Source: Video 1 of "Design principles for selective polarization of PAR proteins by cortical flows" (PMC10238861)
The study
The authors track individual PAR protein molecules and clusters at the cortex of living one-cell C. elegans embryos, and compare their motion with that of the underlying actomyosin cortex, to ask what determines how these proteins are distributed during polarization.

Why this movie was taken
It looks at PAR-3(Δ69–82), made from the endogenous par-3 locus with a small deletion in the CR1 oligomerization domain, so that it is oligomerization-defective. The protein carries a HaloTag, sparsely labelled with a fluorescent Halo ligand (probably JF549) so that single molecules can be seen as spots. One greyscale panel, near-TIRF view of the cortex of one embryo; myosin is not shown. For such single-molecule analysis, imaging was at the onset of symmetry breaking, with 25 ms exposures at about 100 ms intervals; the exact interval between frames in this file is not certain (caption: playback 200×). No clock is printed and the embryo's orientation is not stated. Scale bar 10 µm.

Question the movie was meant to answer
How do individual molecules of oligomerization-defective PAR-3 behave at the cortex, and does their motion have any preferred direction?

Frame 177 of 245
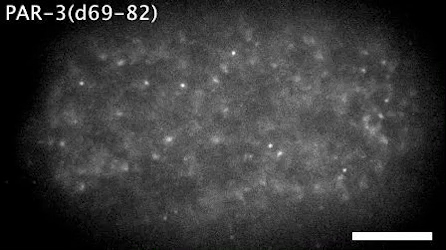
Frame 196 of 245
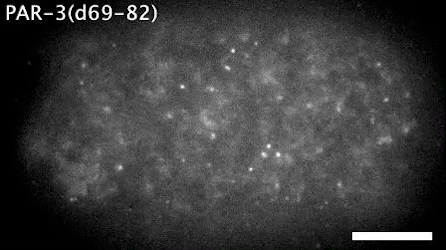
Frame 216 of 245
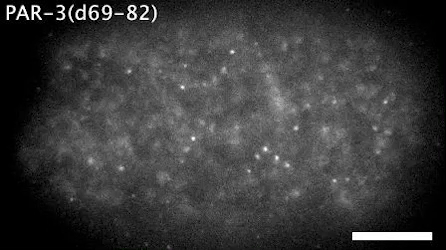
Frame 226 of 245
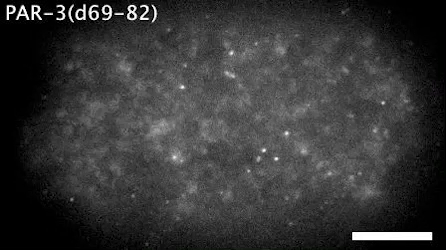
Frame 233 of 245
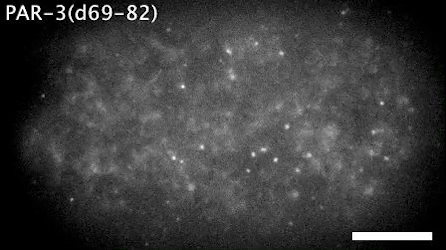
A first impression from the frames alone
Leftward motion stops within a few µm of mid-cell, not just at the left end. Seen by eye: one sharp molecule in the upper left half, present from about frame 140, creeps left by up to about 0.4 µm until about frame 175. It then holds within about 0.1 µm along the long axis to the end. Over frames 196-245 the upper mid-cell molecule, only about 6 µm to its right, moves roughly 0.6 µm left. The top member of the group right of mid-cell moves about 0.9 µm, and a molecule toward the right end about 0.6-0.7 µm. The earlier summary placed the lack of drift at the left end, but the stopping zone appears to lie just left of mid-cell and may set in during the movie. Inference: a steep velocity gradient there would mean cortex converging and being compressed, perhaps the edge of a contractile domain. Alternatively, this one molecule is pinned to a slow structure or stuck to the glass. One molecule cannot define a boundary.

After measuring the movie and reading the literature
Surface drift is weak in one egg half
In this one worm egg, surface molecules drift toward the presumed head end mainly in the presumed rear half and on average barely move in the front part, in line with a gradual flow profile the source paper already plots, and the one "stopped" molecule does not show a sharp boundary.

What could not be tested comes first: this file has no myosin or actin channel, and the other movies show one end of the egg only. Compression, contractility and cause therefore remain inference, and everything below is one embryo.

The description is accurate. One molecule appears at frame 135, moves left about 0.4 µm by about frame 180, then holds within about 0.08 µm along the axis. Over the last 50 frames the three comparison molecules move 0.6, 0.9 and 0.7 µm left. Five immobile spots rule out stage drift. Once it holds, the focal molecule cannot be told from a stuck spot, though it had moved before.

Tracking the rest gives a contrast. Left of 26 µm the mean drift is -0.008±0.010 µm per 10 frames (483 tracks); right of 28 µm it is -0.059±0.008 (831 tracks). In frames 196-245, 1 of 10 longer tracks left of 26 µm moved left by more than 0.1 µm, against 12 of 16 to the right.

Three results go against a fixed or sharp stopping zone. In frames 81-195, 13 of 20 longer left-half tracks did move left, as often as on the right. A dim molecule at the same axial position keeps going left to the end. A single step predicts held-out displacements worse than a smooth gradient, and its position is unresolved between 12 and 47 µm. The left half may thus fluctuate, but the all-track ensemble there does not change significantly (-0.021±0.015 to +0.003±0.020), and in frames 1-80 only 5 of 24 went left, so no single onset is shown.

The source paper supplies the ordinary account. Fig. 6G-I plots a fitted flow profile that is near zero in the anterior third and peaks in the posterior. Its formula gives 0.014 µm/s at the focal spot and 0.038-0.097 at the three others; this embryo fits at 0.65±0.10 of its amplitude, in keeping with reduced flow in the mutant. The match is rough: a straight line does slightly better than the curve, and some 6 µm bins differ twofold. Drift also weakens leftward in 5 of 7 panels of the other movies.

Other papers measure such gradients and report flow oscillations of about 33 s, which could give the move-then-hold timing; that is inference. What remains new is a coarse position-resolved check for this mutant. Myosin in the same embryo, which Methods says was acquired for such analyses, would decide between fluctuation, pinning and convergence.

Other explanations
1. Leftward motion in the left half really stops during the movie (the reader's "may set in"). FOR: 13 of 20 longer left-half tracks went left in frames 81-195, 1 of 10 in 196-245, P 0.007 with windows chosen afterwards. AGAINST: in frames 1-80 only 5 of 24 went left, so it is not a one-way stop; the all-track ensemble changes only from -0.021±0.015 to +0.003±0.020; the dim molecule at the same position keeps going. About 30%, as a fluctuation on top of the profile.

2. Sharp boundary. AGAINST: a step predicts worst of the three profiles, and its fitted position spans 12-47 µm (90% bootstrap). Not excluded, about 5%.

3. Focal molecule pinned or stuck to glass after about frame 180. FOR: its late x range equals that of immobile spots, and immobile spots occur inside the outline. AGAINST: it moved 0.4 µm first. About 25% for this molecule; ensemble result is the same with immobile tracks included.

4. Local convergence or a pulsed contraction. FOR: one track near 15 µm turns right late. AGAINST: ensemble at 15-20 µm is +0.026±0.045 in frames 197-245. Untestable without myosin.

5. Stage drift or repeated frames. Excluded by the immobile spots and frame differences.

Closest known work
PMC10238861 (source, opened) is nearest: same axial flow profile plotted and used for modelling. Differs: not shown for Δ69-82 molecules by position. What is left as new is only that position-resolved check in one embryo, with large errors.

PMC6226289 (opened, passages): AP velocity profiles of the zygote in 18 bins, high velocities in the posterior bins, flow oscillating with a period of about 33 s in controls. Differs: myosin PIV.

PMC5117871 (opened, passages): measures v_x(x), its gradient and compression-driven actin alignment at the pseudocleavage furrow; the equatorial region is a gradual transition zone. Differs: actin and myosin.

PMC13630317 (opened, passages): steep posterior-to-anterior speed gradient from tracked myosin foci, compressing anterior. Differs: probe and model.

PMC11383301 (opened, passages): single-molecule PAR-3 dynamics; no axial velocity profile in the passages read.

PMC5354522 (search result only): pulsatile RhoA and myosin foci in the zygote.

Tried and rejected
Could not be run: comparison with myosin or actin flow in the same embryo, and a true test of cortical density (neither channel is in the file).

6-10 µm bins in separate time windows: errors of 0.02-0.08 µm per 10 frames, too wide to find an edge or an onset.

Diffuse intensity as a crude density proxy: no peak grows at 22-26 µm, relative value 1.13-1.22 throughout; weak, since it is not a cortex marker.

Step-position fit: 90% bootstrap range 12-47 µm, so no edge located.

Short and long tracks separately: left -0.006±0.011 against right -0.050±0.010; left -0.013±0.016 against right -0.077±0.013, so the contrast is not made by a few bright spots.

Detection check: the method recovers drift in the WT panel (-0.075 to -0.158) and in the right half here.

